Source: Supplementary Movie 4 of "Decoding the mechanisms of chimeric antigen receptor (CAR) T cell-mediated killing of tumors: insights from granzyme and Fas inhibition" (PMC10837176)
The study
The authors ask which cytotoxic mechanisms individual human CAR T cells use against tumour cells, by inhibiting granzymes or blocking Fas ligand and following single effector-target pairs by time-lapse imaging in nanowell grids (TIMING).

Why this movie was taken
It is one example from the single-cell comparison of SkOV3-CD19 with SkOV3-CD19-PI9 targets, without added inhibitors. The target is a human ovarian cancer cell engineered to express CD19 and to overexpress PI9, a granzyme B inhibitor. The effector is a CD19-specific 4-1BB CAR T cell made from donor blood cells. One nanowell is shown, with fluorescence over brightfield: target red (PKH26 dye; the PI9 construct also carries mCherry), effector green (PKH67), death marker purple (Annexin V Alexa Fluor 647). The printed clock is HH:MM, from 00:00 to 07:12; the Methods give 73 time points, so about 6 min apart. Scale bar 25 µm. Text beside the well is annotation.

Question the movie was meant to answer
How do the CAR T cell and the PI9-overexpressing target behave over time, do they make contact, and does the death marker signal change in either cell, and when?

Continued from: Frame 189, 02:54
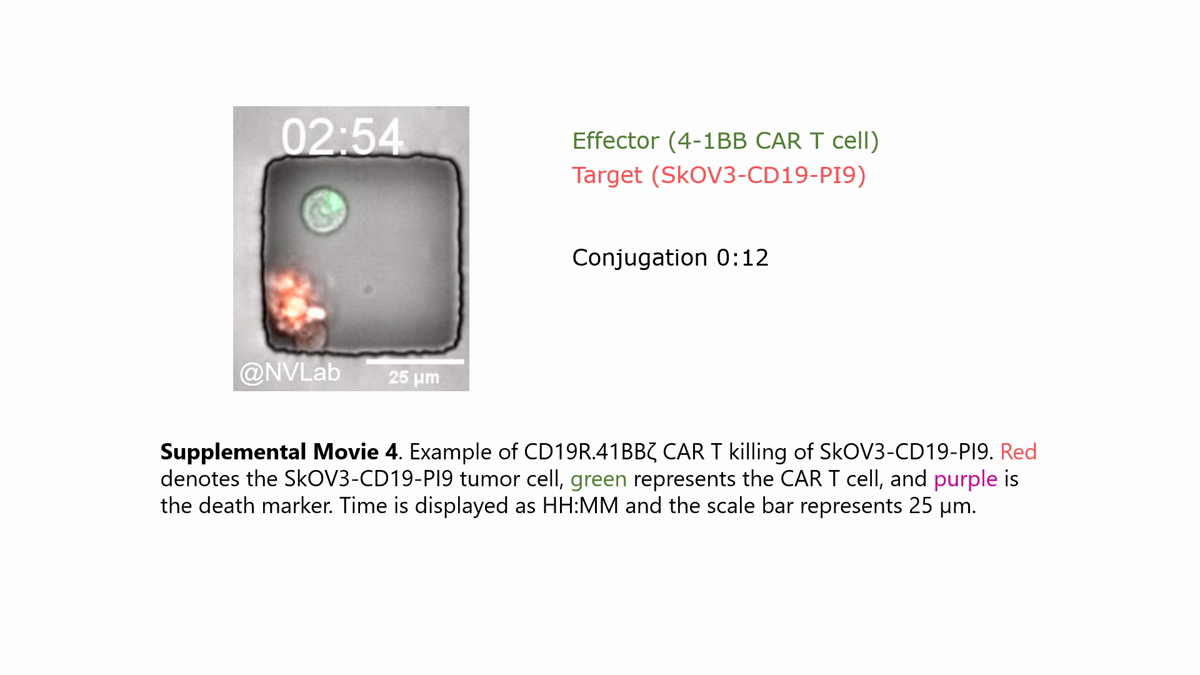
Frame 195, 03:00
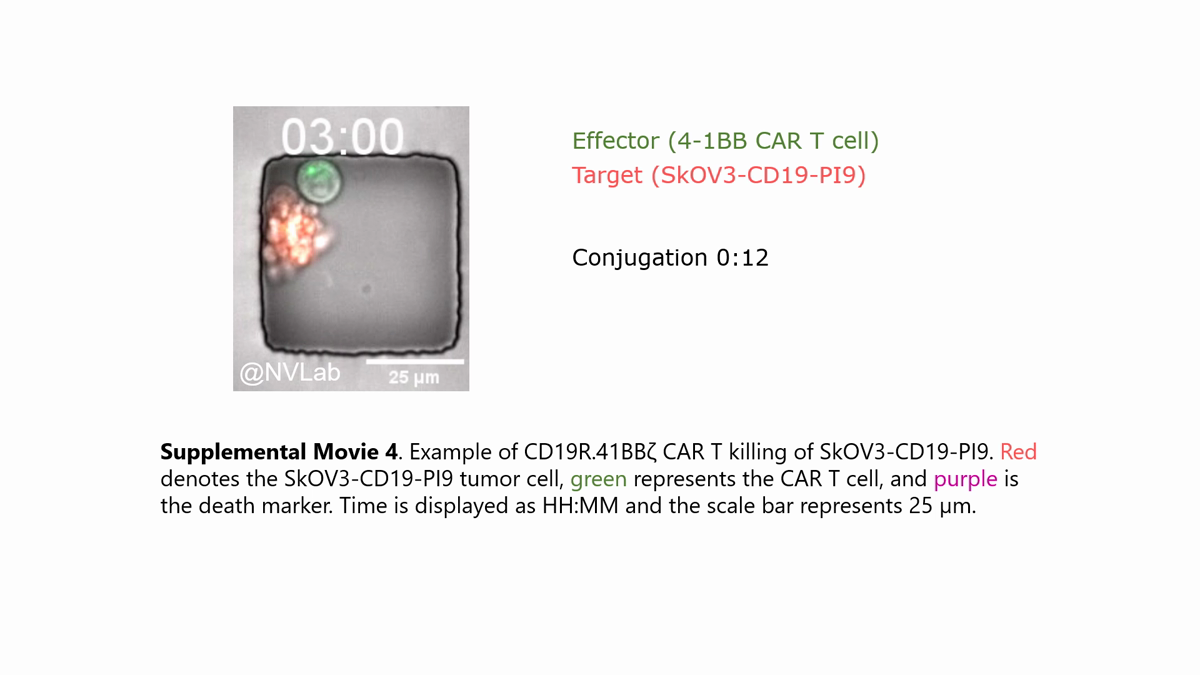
The CAR T cell and its dying target come back together, so the separation at 02:42 to 02:54 was not a final release. The target does most of the travelling, about 17 µm along the wall in 6 minutes, while the T cell shifts about 7 µm the same way and comes to rest against the adjoining wall. The blebbed tumour cell is unlikely to crawl this far, so it was probably carried by fluid motion or pulled by a thin tether too faint to see. The T cell remains round, without a crawling front, and its PKH67 patch lies to one side rather than toward the touching lobes, so this looks like abutment rather than a rebuilt synapse.

The target is still one cluster of small, tightly packed lobes. Its large pale bleb now lies at the opposite end, most simply because the unanchored body has turned over. Neither cell shows Annexin V, now 90 minutes after the target began blebbing.

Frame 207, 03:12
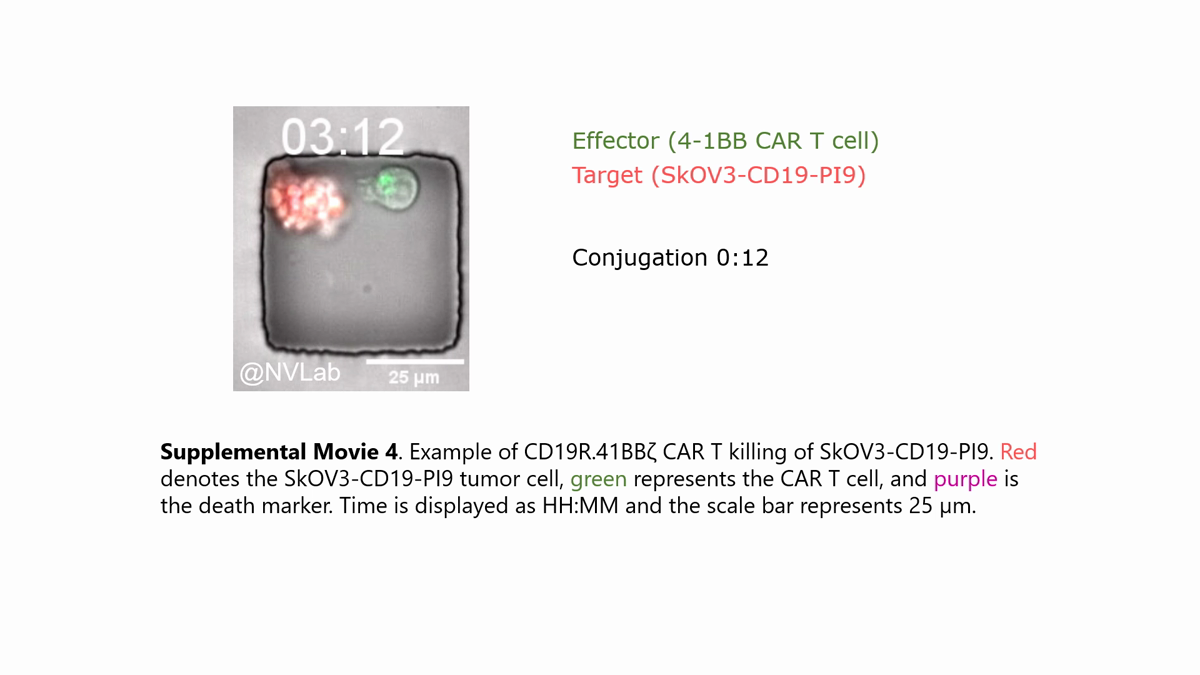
The CAR T cell separates from the dying tumour cell again and regains a polarised, motile-looking shape. By 03:06 it has moved about 16 µm from the wall, still round, and sits about 2 µm from the nearest bleb; this supports the view that the 03:00 contact was only abutment. By 03:12 its body is about 8 µm from the target and a pale, streaked extension roughly 5 µm long points back toward it. The PKH67 patch, on the far side at 03:06, now lies at the extension's base. Crawling T cells often carry their centrosome and vesicles toward the rear, so this is probably a uropod or retraction fibres behind a departing cell, although a new protrusion probing the target is possible.

The target remains a tightly lobed cluster and shifts into the corner, its pale bleb changing position as the body turns. At 03:12 a slight tint spreads through the packed lobes and exceeds anything seen earlier, so the first phosphatidylserine may be reaching Annexin V, but the cluster is out of focus and no distinct patch can be scored. The T cell shows none.

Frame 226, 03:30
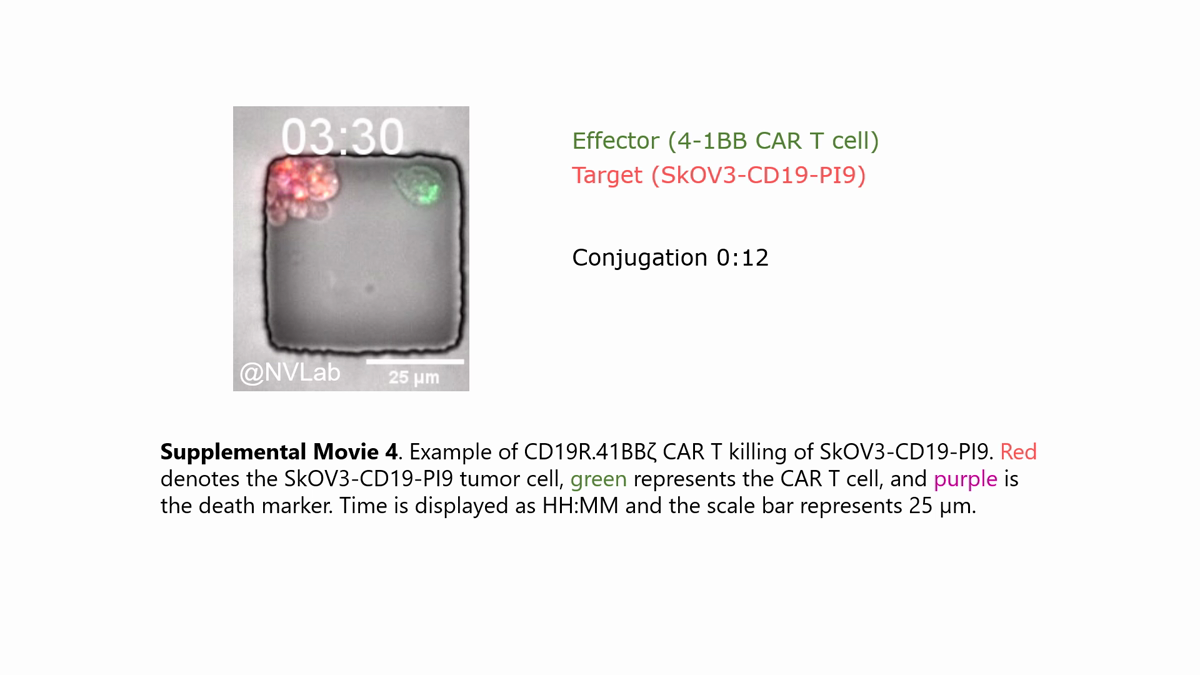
The dying tumour cell now gives its first convincing Annexin V signal, about 108 minutes after blebbing began and 192 minutes after first touch. Small patches appear among the packed lobes by 03:18 and remain, shifting as the cluster turns, at 03:24 and 03:30; the doubtful tint at 03:12 may have been their beginning. Caspase-activated scramblases probably expose phosphatidylserine here, although torn membrane could also admit Annexin V. Staining stays patchy, so wholesale rupture is not evident. The outer lobes look paler, rounder and more translucent, up to roughly 8 µm wide, which fits swelling as ion control fails, though sharper focus contributes. The target has thus died despite PI9, but the trigger remains unknown.

The CAR T cell withdraws to a gap of about 15 µm, supporting the uropod or retraction-fibre reading at 03:12. It rounds up, briefly shows a thin spike at 03:24, then tapers toward the target with its PKH67 patch on the far side, probably exploring without a synapse. It shows no Annexin V.

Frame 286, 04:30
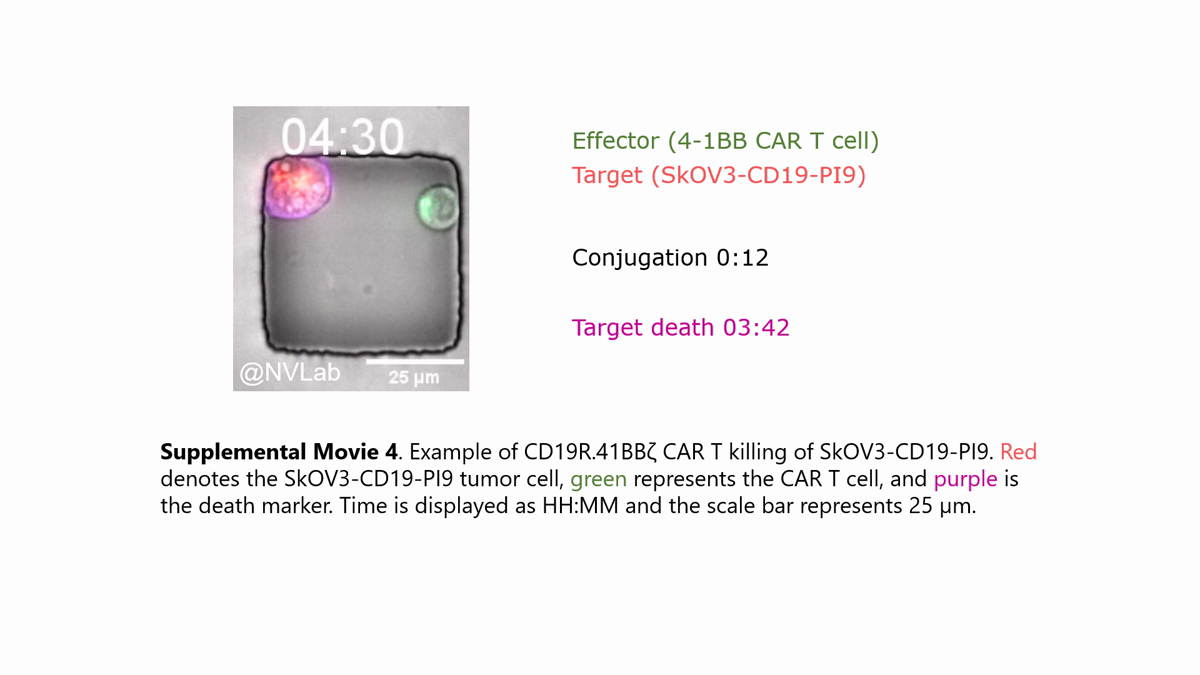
The dying tumour cell loses its lobed apoptotic form within about 6 minutes, rounds into one smooth body, and only then swells, probably entering secondary necrosis. Packed lobes persist at 03:36; by 03:42, the time the authors score as death, most have gone inside a continuous outline, with a few left beside the wall, and by 03:48 the outline is complete, about 17 µm across and enclosing pale globules. The visible area does not grow during this change, so the lobes have probably merged or been enclosed by a large bleb, perhaps as cortical contraction fails. From 03:48 to 04:30 the area then grows by about 13%, as expected if failing ion control draws in water.

Annexin V changes over the same period from scattered patches to a rim, visible by 03:42, and by 04:30 it has also built up over the interior. Phosphatidylserine is therefore accessible around most of the visible edge; the interior signal could mean entry through a leaking membrane, or the upper and lower surfaces seen in projection. Scored death comes 3.5 hours after conjugation and 132 minutes after blebbing began, so the 03:18 patches were an earlier, weaker stage.

The CAR T cell stays largely rounded, shifts briefly into the well at 03:48 and returns to the wall, without recontacting the target. It remains free of Annexin V, so it shows no sign of death, but no clear crawling polarity either.

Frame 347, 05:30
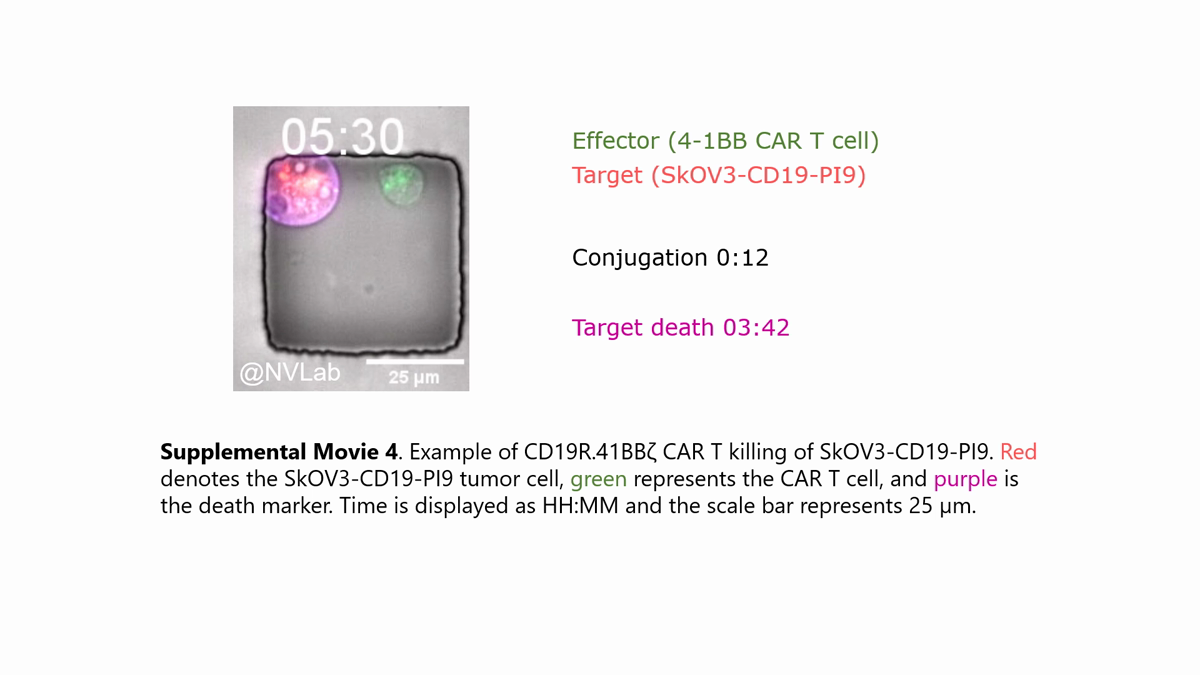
The dead tumour cell keeps swelling and probably loses its membrane barrier, supporting secondary necrosis. Between 04:30 and 05:06 its smooth body expands from about 17 to 19 µm across, then grows only slowly. Water entry as ion control fails is the likely cause. Annexin V over both rim and interior keeps strengthening until about 05:00, then levels off, as expected if the accessible phosphatidylserine approaches saturation, including inner membranes if the probe has entered. Widefield signal from the upper and lower surfaces could look similar, so rupture is not proven. A rounded, PKH26-poor compartment beside the wall, clear by about 05:12, may be a swollen vacuole or bleb.

The CAR T cell becomes active again. It moves along the wall, then into the well to within about 7 µm of the target at 05:12, backs off to the far wall by 05:24, and comes back to about 9 µm by 05:30, averaging roughly 1 µm/min. Its spike at 04:36 points back along its path, suggesting a retraction fibre. Ragged protrusions at 05:00 and, on the side facing the target, at 05:24 are each followed by a move that way, so they are probably leading, actin-driven probes. The mostly round body means that some movement could be passive drift. It remains free of Annexin V and makes no visible recontact, so it appears to have survived the kill.

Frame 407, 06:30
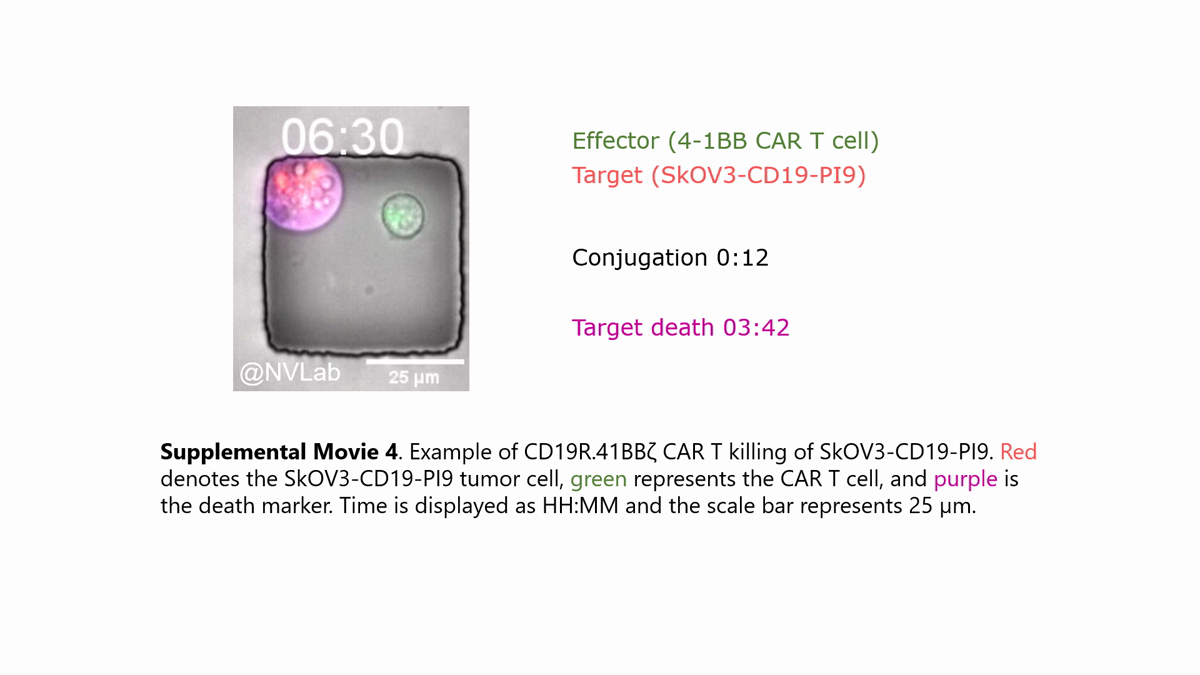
The dead tumour cell keeps swelling slowly, bulging about 1 µm farther into the well to reach roughly 20 µm across. Annexin V still covers its rim and interior at an unchanged level, so binding has probably reached its limit. The red-labelled material does not fade or spread measurably during this hour; it remains clumped, as expected for PKH26 held in collapsed membranes, so there is no visible sign here of soluble mCherry leaking away. Round, pale compartments remain, probably swollen vacuoles, but the PKH26-poor one near the wall is less distinct by 06:30.

The CAR T cell remains motile but explores without engaging. At 05:36 it extends ragged protrusions into the well, then moves about 11 µm that way by 05:48, so these are probably leading, actin-driven probes. At 05:54 it has moved back about 5 µm and trails a tapered spike roughly 4 µm long toward the place it left, most likely a retraction fibre; this is also its nearest approach to the target, with a gap of about 8 µm. New ragged protrusions appear on other sides at 06:00 and 06:18, neither aimed at the target, and the cell then rounds up. It shows no Annexin V and no recontact, supporting survival after the kill.

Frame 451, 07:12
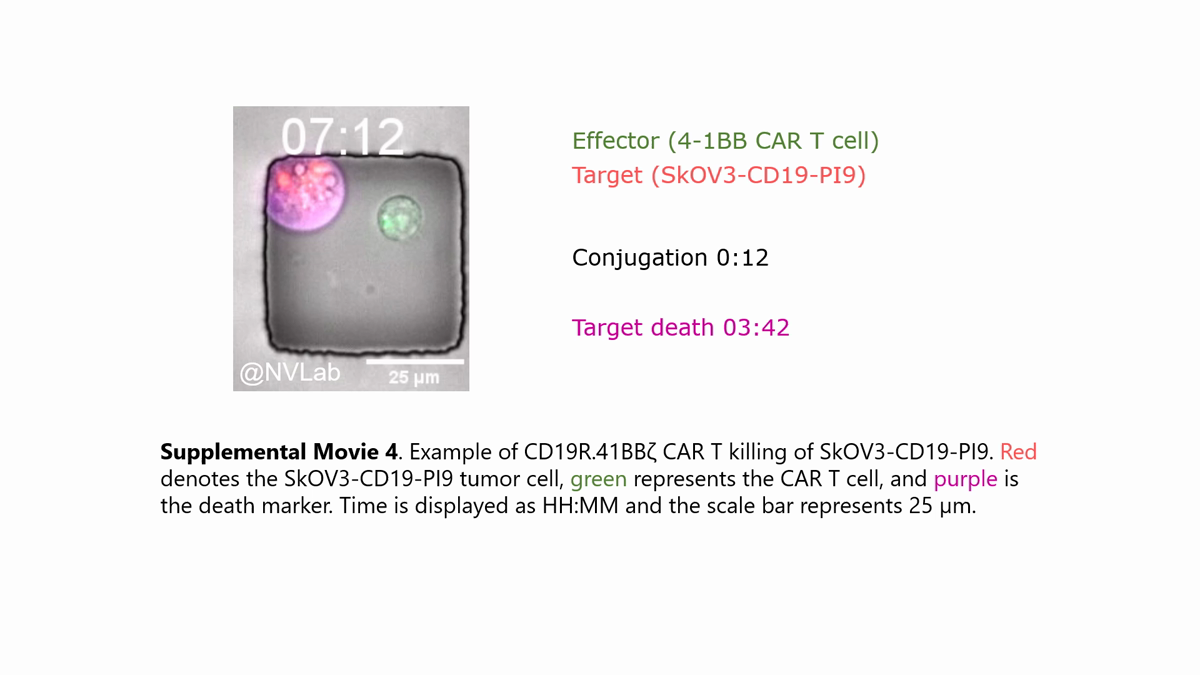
The CAR T cell ends the movie alive-looking and still remodelling its surface, but without re-engaging its dead target. At 06:36 it tapers toward the target while a thin spike projects from its opposite side. Both are gone by 06:42, so this was probably a brief probe with a trailing retraction fibre. It then stays rounded, with a granular interior and small edge irregularities, shifting only a few micrometres. By 07:12 its PKH67 patch lies on the target side, but a gap of about 8 µm rules out a visible synapse. It shows no Annexin V.

The dead tumour cell has nearly stopped swelling at roughly 20 µm across, and Annexin V persists over its rim and interior. Its volume has probably approached a limit as the leaky membrane lets osmotic gradients dissipate.

PI9 therefore did not save this target: contact preceded blebbing by about 84 minutes and convincing Annexin V staining by 192. One pair cannot show whether PI9 delayed death or which cytotoxic route caused it.

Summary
A CAR T cell that binds CD19 on a tumour cell can kill it through perforin and granzymes or Fas ligand; PI9 hampers granzyme B. Here the T cell first touches the target at 00:06 (conjugation scored 0:12), stops crawling and rounds against it by 00:42. Its PKH67 patch points at the target from 00:54 to 01:06, possibly a polarised synapse. The target keeps ruffling or protruding until it begins blebbing at 01:30, then breaks into lobes, with pale separate blebs by 02:12, an apoptosis-like sequence probably driven by caspases. The T cell separates at 02:42, touches the drifting target again at 03:00, and separates by 03:06. Convincing Annexin V patches appear on the target at 03:18 and a rim by 03:42, showing that phosphatidylserine has become accessible. Between 03:36 and 03:48 the lobes give way to one smooth body, which then swells from about 17 to 20 µm, probably by secondary necrosis. The T cell stays Annexin V-negative and keeps remodelling or moving until 07:12, so it appears to survive.

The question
The movie answers clearly for the visible behaviour of this pair. Contact begins at 00:06 and lasts, apart from uncertainty in blurred frames around 02:30 to 02:36, until 02:42. Target staining is doubtful at 03:12, convincing but patchy from 03:18, and strong over rim and interior by 04:30, levelling off around 05:00. The authors score death at 03:42. The T cell shows no Annexin V in any frame. The study's example with an unmodified SkOV3-CD19 target (Supplementary Movie 3) runs through the same order faster: contact at 00:06, blebbing by 00:54, first Annexin V about 01:24, scored death 02:18. That fits PI9 slowing the kill, but it is one pair each. The paired NALM6 examples (Movies 1 and 2) both show 3 hours from conjugation to scored death. The cytotoxic route is not revealed, and PI9 may also affect Fas killing, a disputed point [PMC11222584].

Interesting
Blebbing precedes convincing Annexin V by 108 minutes here, against about 30 minutes in Movie 3. Caspase-driven contraction may have begun well before phosphatidylserine exposure, or early staining was too weak to detect. The order is fairly certain, its cause is not. A caspase-3 reporter imaged with a second phosphatidylserine probe would test this.

The lobed corpse becomes smooth without gaining visible area, then swells beyond its starting width. This could be passive secondary necrosis or gasdermin E pores opened by caspase-3, which promote lysis in some cells [PMC5216131] but are dispensable in others [PMC12697764]. Swelling is likely, the mechanism a guess. A membrane-impermeant DNA dye would time leakage; gasdermin E knockout would test the pore.

The T cell stays beside its target for about 72 minutes after blebbing begins, then separates before Annexin V is convincing. Target contraction or shedding of engaged receptors [PMC7614748] may help release it, but tumbling could break the bond; confidence is low. Caspase inhibition, with tracking of T cell calcium and granule polarity across many pairs, would separate these.

